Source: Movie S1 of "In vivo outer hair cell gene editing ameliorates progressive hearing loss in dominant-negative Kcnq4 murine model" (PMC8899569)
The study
The authors made mice carrying a dominant-negative Kcnq4 variant (p.W276S), a model of the inherited progressive deafness DFNA2, and tested Cas9 disruption of the mutant allele in the inner ear. Kcnq4 encodes the potassium channel Kv7.4, found in outer hair cells.

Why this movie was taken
It shows the ex vivo thallium assay in a wild-type cochlea, with no gene editing. Thallium passes through potassium-permeable channels and stands in for potassium. The opened cochlea (7-week-old mice in this assay) was loaded with FluxOR, a thallium-sensitive dye, then thallium buffer was added without mechanical stimulation. The view is the apical turn (6 kHz region), a single panel imaged by confocal microscopy. Pseudocolour gives FluxOR-thallium intensity: purple low, red high. The caption says 0 to 120 s after thallium addition, "reframed in 30 s"; the exact frame interval is unclear. No clock, scale bar or structure labels are printed.

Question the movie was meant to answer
Does the FluxOR signal change in the wild-type organ of Corti after thallium is added, and if so, where and when?

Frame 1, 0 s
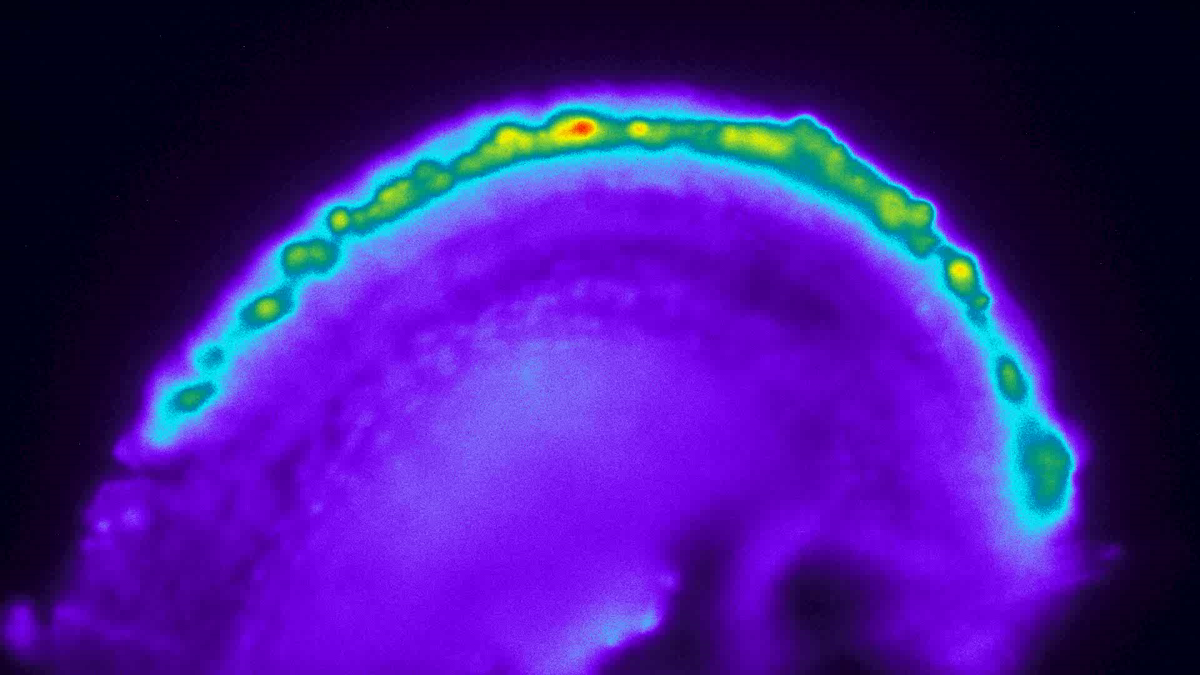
The organ of Corti at the cochlea's low-frequency end is a ribbon of sensory and supporting cells coiled around the modiolus. In vivo, sound deflects hair bundles and potassium enters outer hair cells from endolymph. It then leaves across their basolateral membrane, largely through Kv7.4, which is partly open at rest and helps set a negative resting potential. When mutant subunits join the tetramer, this exit fails and the cells are chronically stressed.

Here thallium replaces potassium and, added outside, should run inward through open potassium-permeable channels, so FluxOR brightens where it enters. With no mechanical stimulus, resting routes should dominate, though Kv7.4 is not the only one: other channels, the Na/K pump and resting transduction current could contribute.

At the start, the signal is already uneven. A beaded band along the outer margin of the turn is strongest, with a few hot patches, while tissue toward the modiolus is dim apart from faint rows of cell-sized spots. The band probably includes the outer hair cell region and neighbouring supporting cells, but individual cells are not resolved. This baseline may reflect dye loading, tissue thickness or very early thallium entry, so only a rise above it can report flux.

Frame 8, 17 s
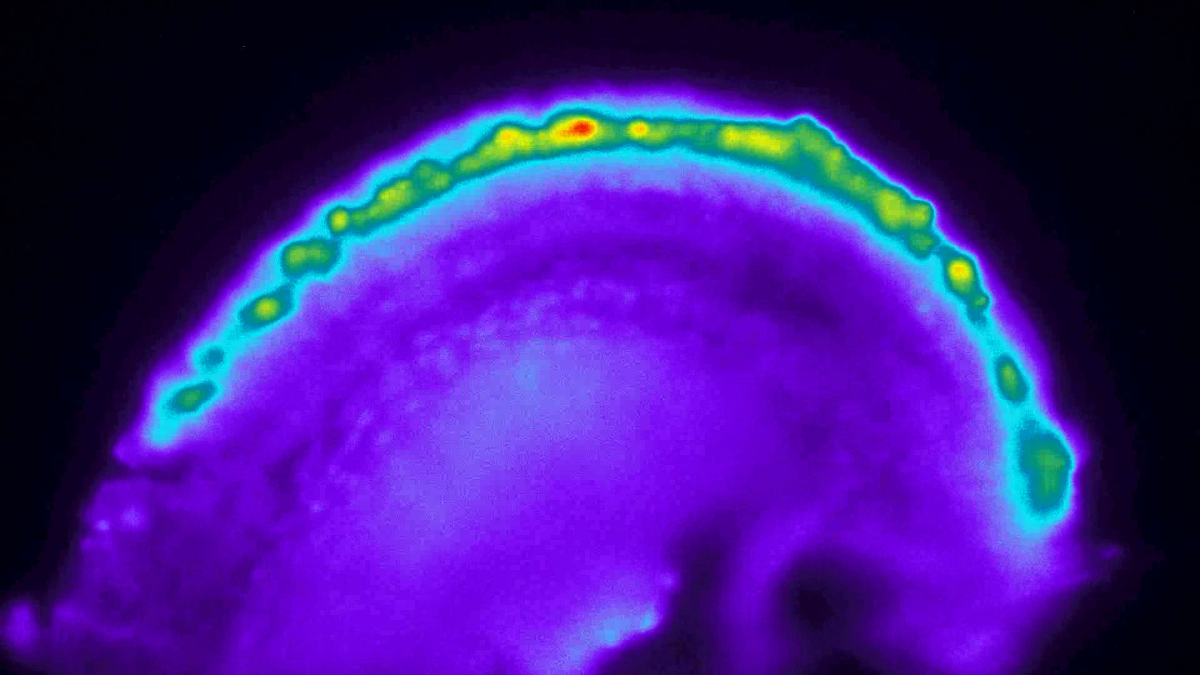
The organ of Corti shows no clear net thallium uptake yet. The FluxOR signal keeps the same pattern along the outer band, and its hottest patch is at most marginally stronger, within the variation between neighbouring frames. The faint cell rows toward the modiolus are also steady.

This favours dye loading or tissue thickness over rapidly growing thallium entry as the source of the starting pattern. In cultured cells, open potassium channels usually give a FluxOR rise within seconds of thallium arriving, so the delay may lie in delivery. Kv7.4 sits on the basolateral membrane of outer hair cells, below the tight junctions of the reticular lamina, so thallium probably has to diffuse in through the basilar membrane or cut edges. Slow influx offset by efflux is another possibility. Because the playback interval is uncertain, this flat period cannot be read as a true lag, nor as evidence that Kv7.4 is closed.

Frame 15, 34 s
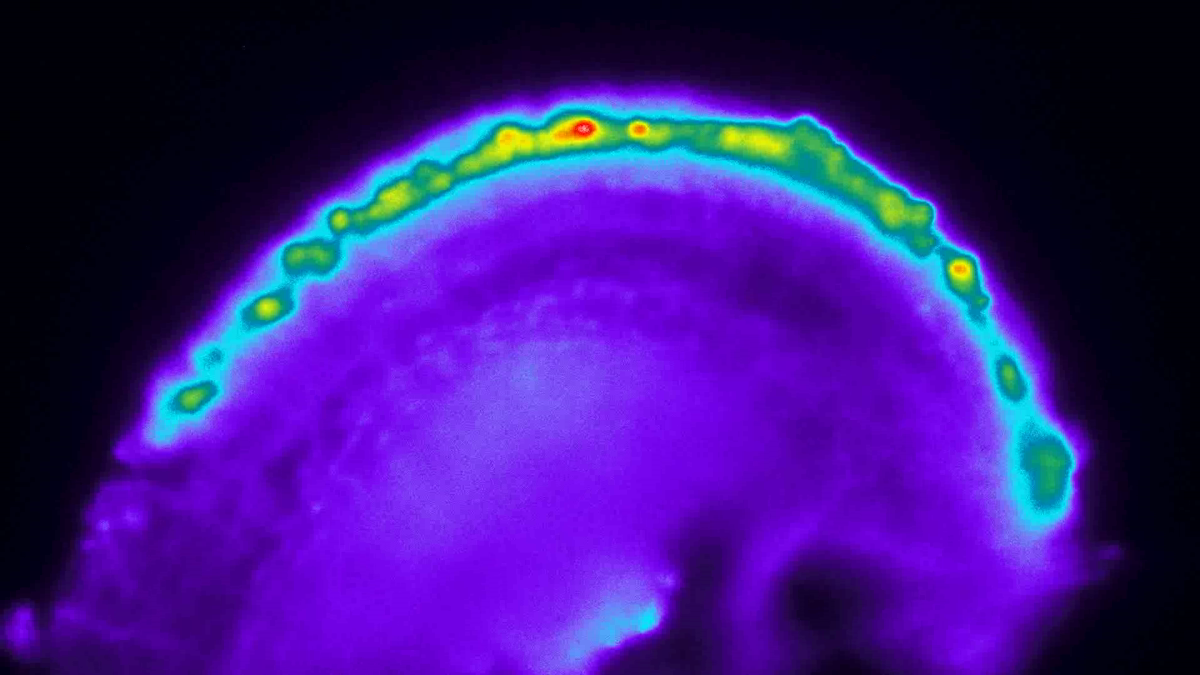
The first rise in FluxOR now appears, but it comes with a loss of signal beside it, so it cannot yet be read as thallium uptake alone. The gain begins at about 24 s and much of it arrives within five seconds. It involves the hottest patch of the outer band, the small spot beside it, the bright bead farther along, two beads near the opposite end and a patch at the tissue edge near the modiolus. Over the same seconds the band's lateral flank, one member of a paired bead and the smallest bead begin to weaken, and the band narrows. The inner cell rows dim slightly.

Thallium could be accumulating where cells combine good dye loading with open permeable routes, and resting Kv7.4 in outer hair cells could contribute. The modiolar patch would then need other channels, the Na/K pump or leaky damaged cells.

Near-simultaneous gains at sites so far apart, paired with losses between them, fit a small change in focal depth at least as well. Thallium arriving by diffusion would be expected to reach these places at different times, and a broader rise would argue more strongly for influx.

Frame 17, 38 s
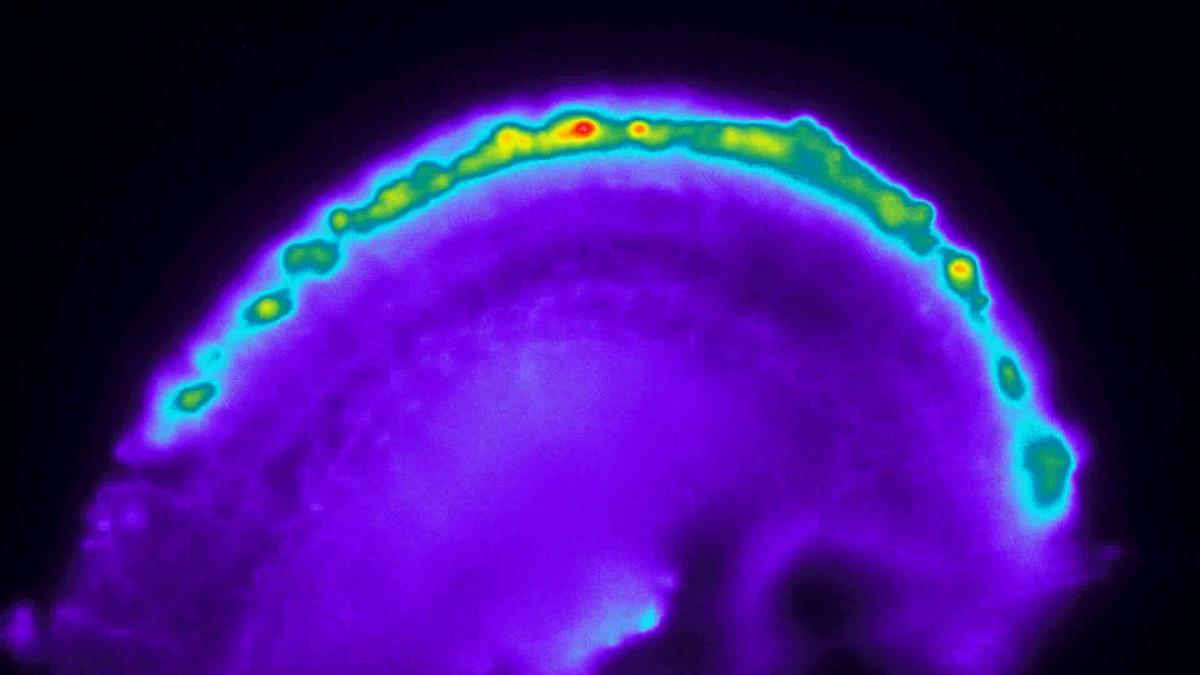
The organ of Corti shows no further thallium uptake over this short interval; the main change is a loss of FluxOR around the peaks. The band narrows again, mostly in one step at about 36 s, as its flanks, one member of the paired bead, the smallest bead and the tissue at the band's tip dim together. The hottest patch, its neighbour and the bright bead farther along are slightly lower, within flicker, while the modiolar edge patch stays at its new level.

Cells are unlikely to release thallium over such a wide area in about two seconds, and steady bleaching would not fall in a step. A small shift in focal depth or tissue height is more likely, since it would thin the blurred flanks while sparing peaks that come into focus.

The earlier rise has therefore not spread into a general response along the band. Slow influx through resting channels such as Kv7.4 could continue beneath this change, but the interval neither shows nor excludes it.

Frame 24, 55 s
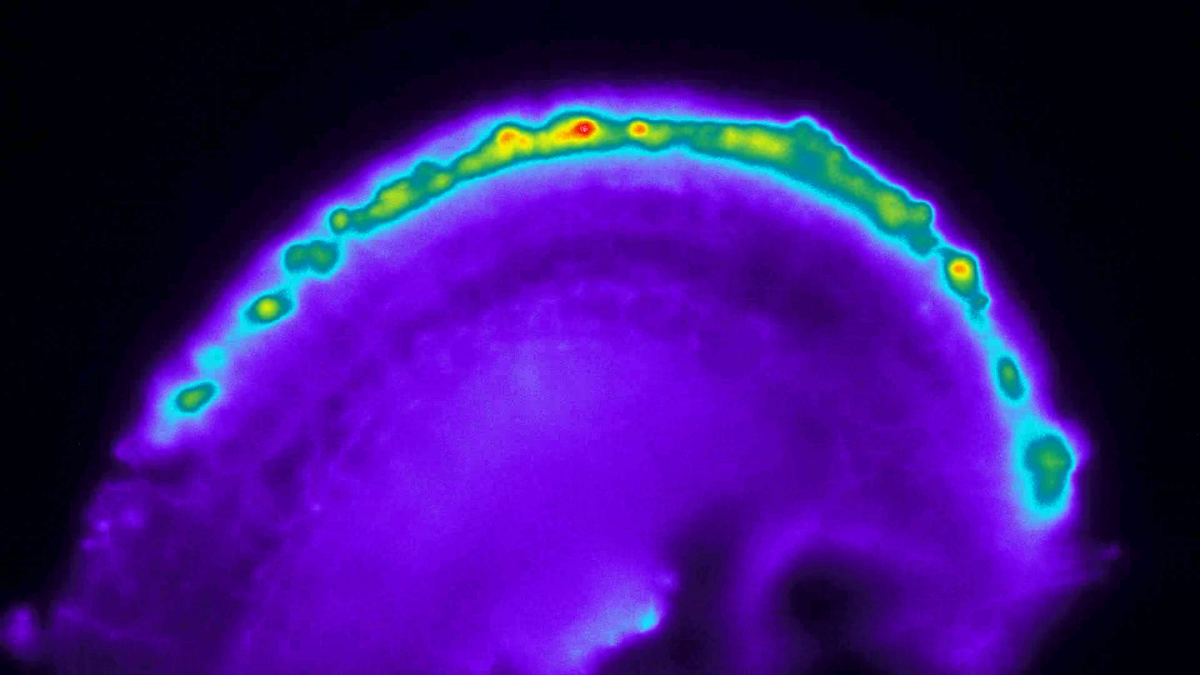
Thallium may still be accumulating slowly in a few parts of the outer band. The hottest patch and the small spot beside it stay level within flicker, but the neighbouring patch strengthens, mostly at about 46 s, and the bright bead farther along and the broad swelling near one end of the band gain slightly. Elsewhere FluxOR falls a little: in the paired bead, the smallest bead and the inner cell rows. The modiolar edge patch also starts to fade. The response remains patchy.

A gain that continues in some cells while others lose signal suits local differences in thallium entry, or a continuing slow focus drift. Thallium entry should also depolarise cells, as raised external potassium does; in outer hair cells this could open more Kv7.4 while weakening the inward driving force, but neither effect can be read here.

The early fading at the modiolar edge argues against steady trapping of thallium there. Uniform bleaching alone would not brighten the neighbouring patch. Without resolved cells or a channel blocker, the rise cannot be assigned to Kv7.4.

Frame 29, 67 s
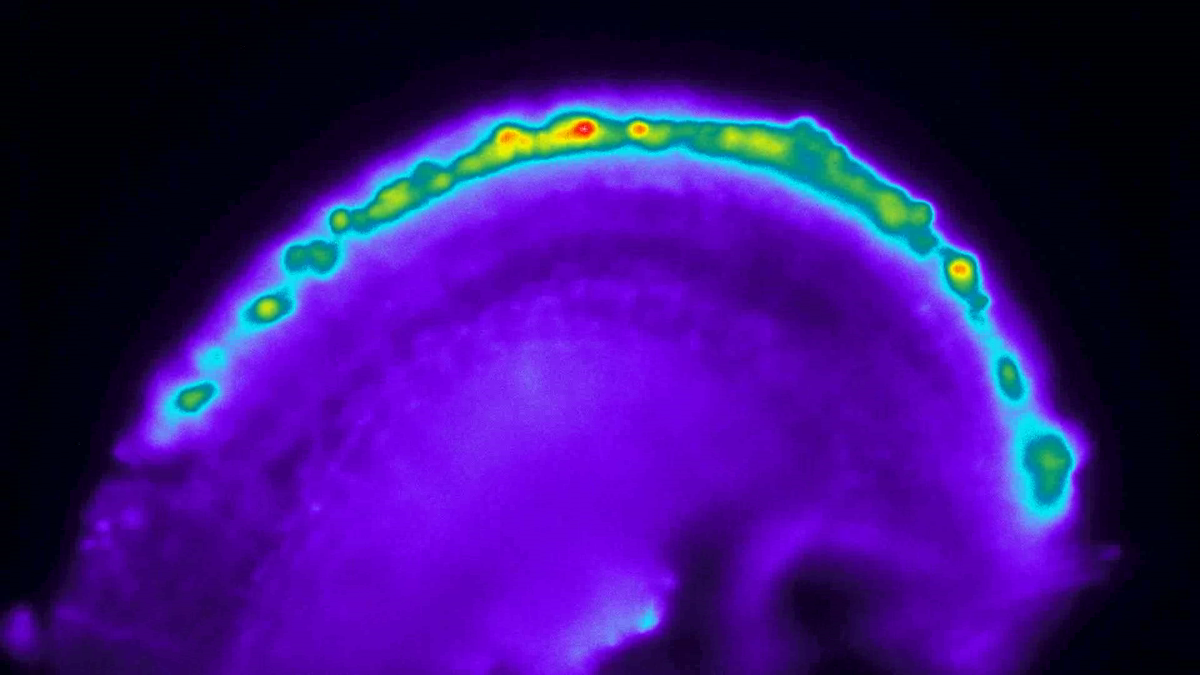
The organ of Corti takes up little further thallium that can be resolved over this interval. FluxOR rises at most marginally in the hottest patch of the outer band, its neighbour and the bright bead farther along, while the isolated beads toward the other end keep their intensity and outline. The faint inner cell rows do not brighten, and a faint glow beyond the outer margin comes and goes, so it is not evidence of flux.

The slow local gain seen earlier has therefore neither accelerated nor spread. Influx may be slowing as the thallium gradient runs down or as entry comes into balance with exit, but limited delivery or bleaching offsetting a small rise would look the same.

The band's single string of irregular beads does not resemble the three-row lattice of outer hair cells and Deiters cells known in the mouse (PMC8252425). Some beads could be clusters of cells, or Hensen cells just lateral to the hair cells, which further weakens any assignment of this signal to Kv7.4.

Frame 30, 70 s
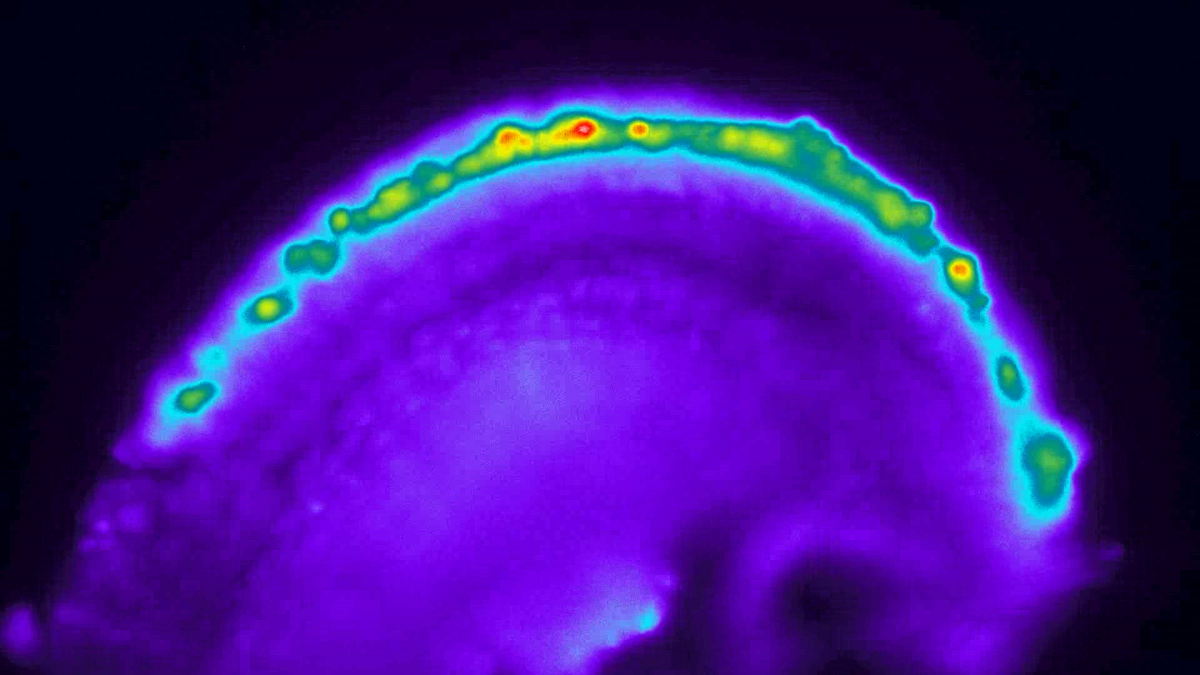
The organ of Corti shows no resolvable further thallium uptake over these three seconds. The core of the hottest patch in the outer band is marginally stronger, but the change is no larger than frame-to-frame flicker. Its neighbour, the separate beads along the turn and the modiolar edge patch keep their intensity and outline. The inner cell rows look slightly crisper without a clear gain, probably because of image compression.

FluxOR reports thallium accumulated inside cells, so a flat signal means little net gain, not closed channels; Kv7.4 could still be passing thallium or potassium in either direction. The hottest core is near the top of the display range, where a further rise would be hard to see. That limit cannot explain the dim inner rows, which have ample room to brighten. Poor dye loading, limited thallium access or low net entry remain possible there.

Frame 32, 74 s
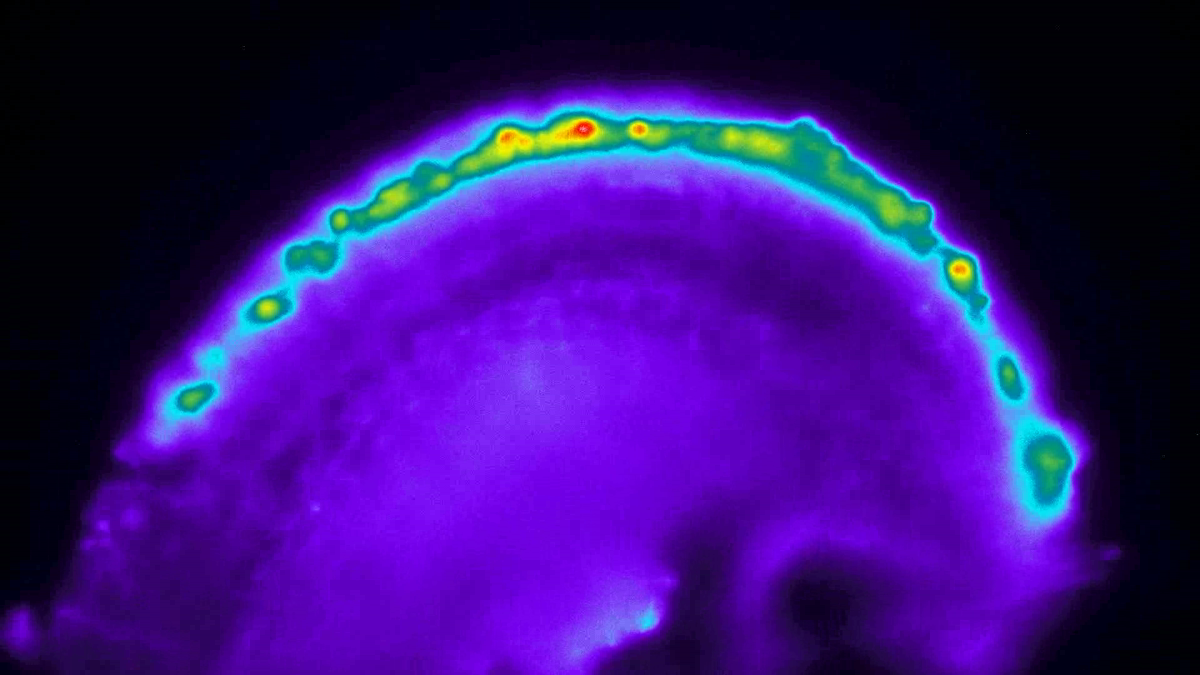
The organ of Corti again shows no resolvable net thallium uptake. FluxOR holds its intensity, within flicker, in the hottest patch of the outer band, in its neighbour and in the separate beads along the turn.

The inner tissue and the modiolar edge patch dim slightly, mostly in the last step, but this is unlikely to be thallium leaving cells. The tissue-free area beyond the margin darkens at the same moment, which reverses its brightening at 70 s, and efflux or dye loss confined to cells would not darken it. A video-encoding or display step is more likely. Such a step comes and goes within a few seconds, so it cannot explain the earlier fading of the haze, which has lasted; focus or bleaching remains likelier there.

The nearly level signal in the brightest parts of the band therefore shows little net change in thallium, with entry and exit nearly balanced or entry too slow to see. Neither case reveals how much of the flux passes through Kv7.4.

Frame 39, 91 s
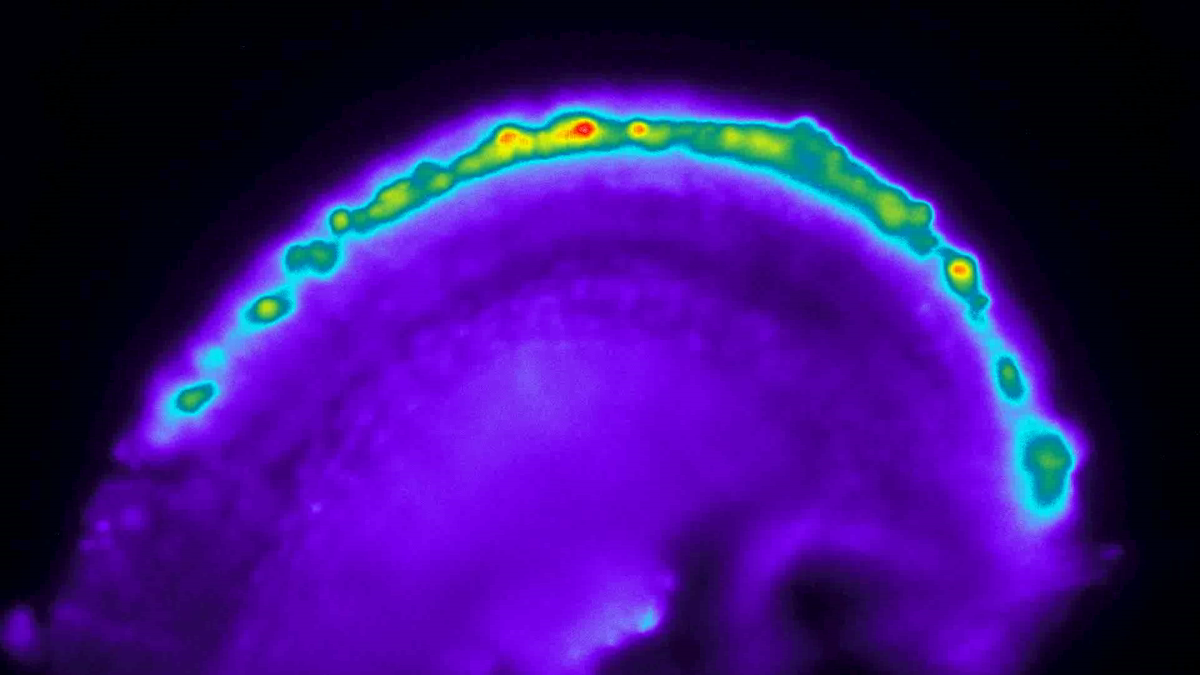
The organ of Corti gains no further thallium that can be resolved, and some sites lose FluxOR signal. The hottest patch of the outer band, its neighbour and the bright bead farther along stay level within flicker. The modiolar edge patch fades further and has now given up most of its earlier rise, while two beads near the opposite end dim slightly. Thallium leaving those cells, dye bleaching or leak, or a slow focus change could each explain this, so the fading cannot be called efflux.

The focal pattern is informative because supporting cells in the mature organ of Corti are coupled by gap junctions made mainly of connexins 26 and 30 (PMC9104564), which pass potassium and probably thallium. If these patches are supporting cells, entering thallium should spread to neighbours, so sharp peaks may mark where dye is concentrated more than where channels are open.

Rounded cells in the inner rows become better outlined without a sustained gain. The sharpening starts with a brief brightening of the tissue-free background, so re-encoding explains it better than uptake.

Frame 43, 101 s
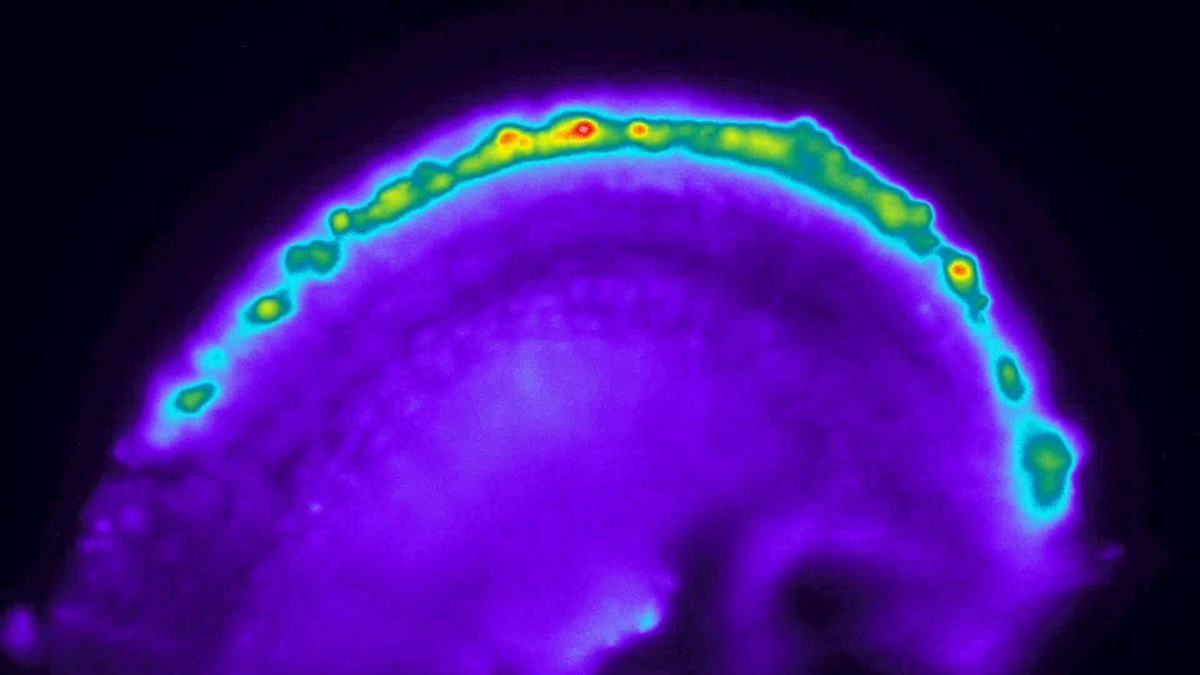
The organ of Corti may gain a little more thallium at its brightest sites, but the change is close to the limit of detection. FluxOR rises slightly at about 94 s in the hottest patch of the outer band, its neighbour, the bright bead farther along and a small bead on the other side of the patch, and these sites stay marginally higher. The smallest bead, the other opposite-end beads and the modiolar edge patch remain essentially level. The hottest core is near the top of the display range, so a further gain there would be compressed.

A rise that starts in one frame at several separate sites could be a small display or focus step, so it is weak evidence for flux. If it is real, it need not mean channels are opening: the Na/K pump accepts thallium in place of potassium, so living cells could accumulate it alongside passive entry through resting channels such as Kv7.4. An inhibitor of each route would be needed to separate them.

The rounded cells of the inner rows become clearer only in the last step, when the tissue-free background also brightens, so re-encoding is again the likelier cause.

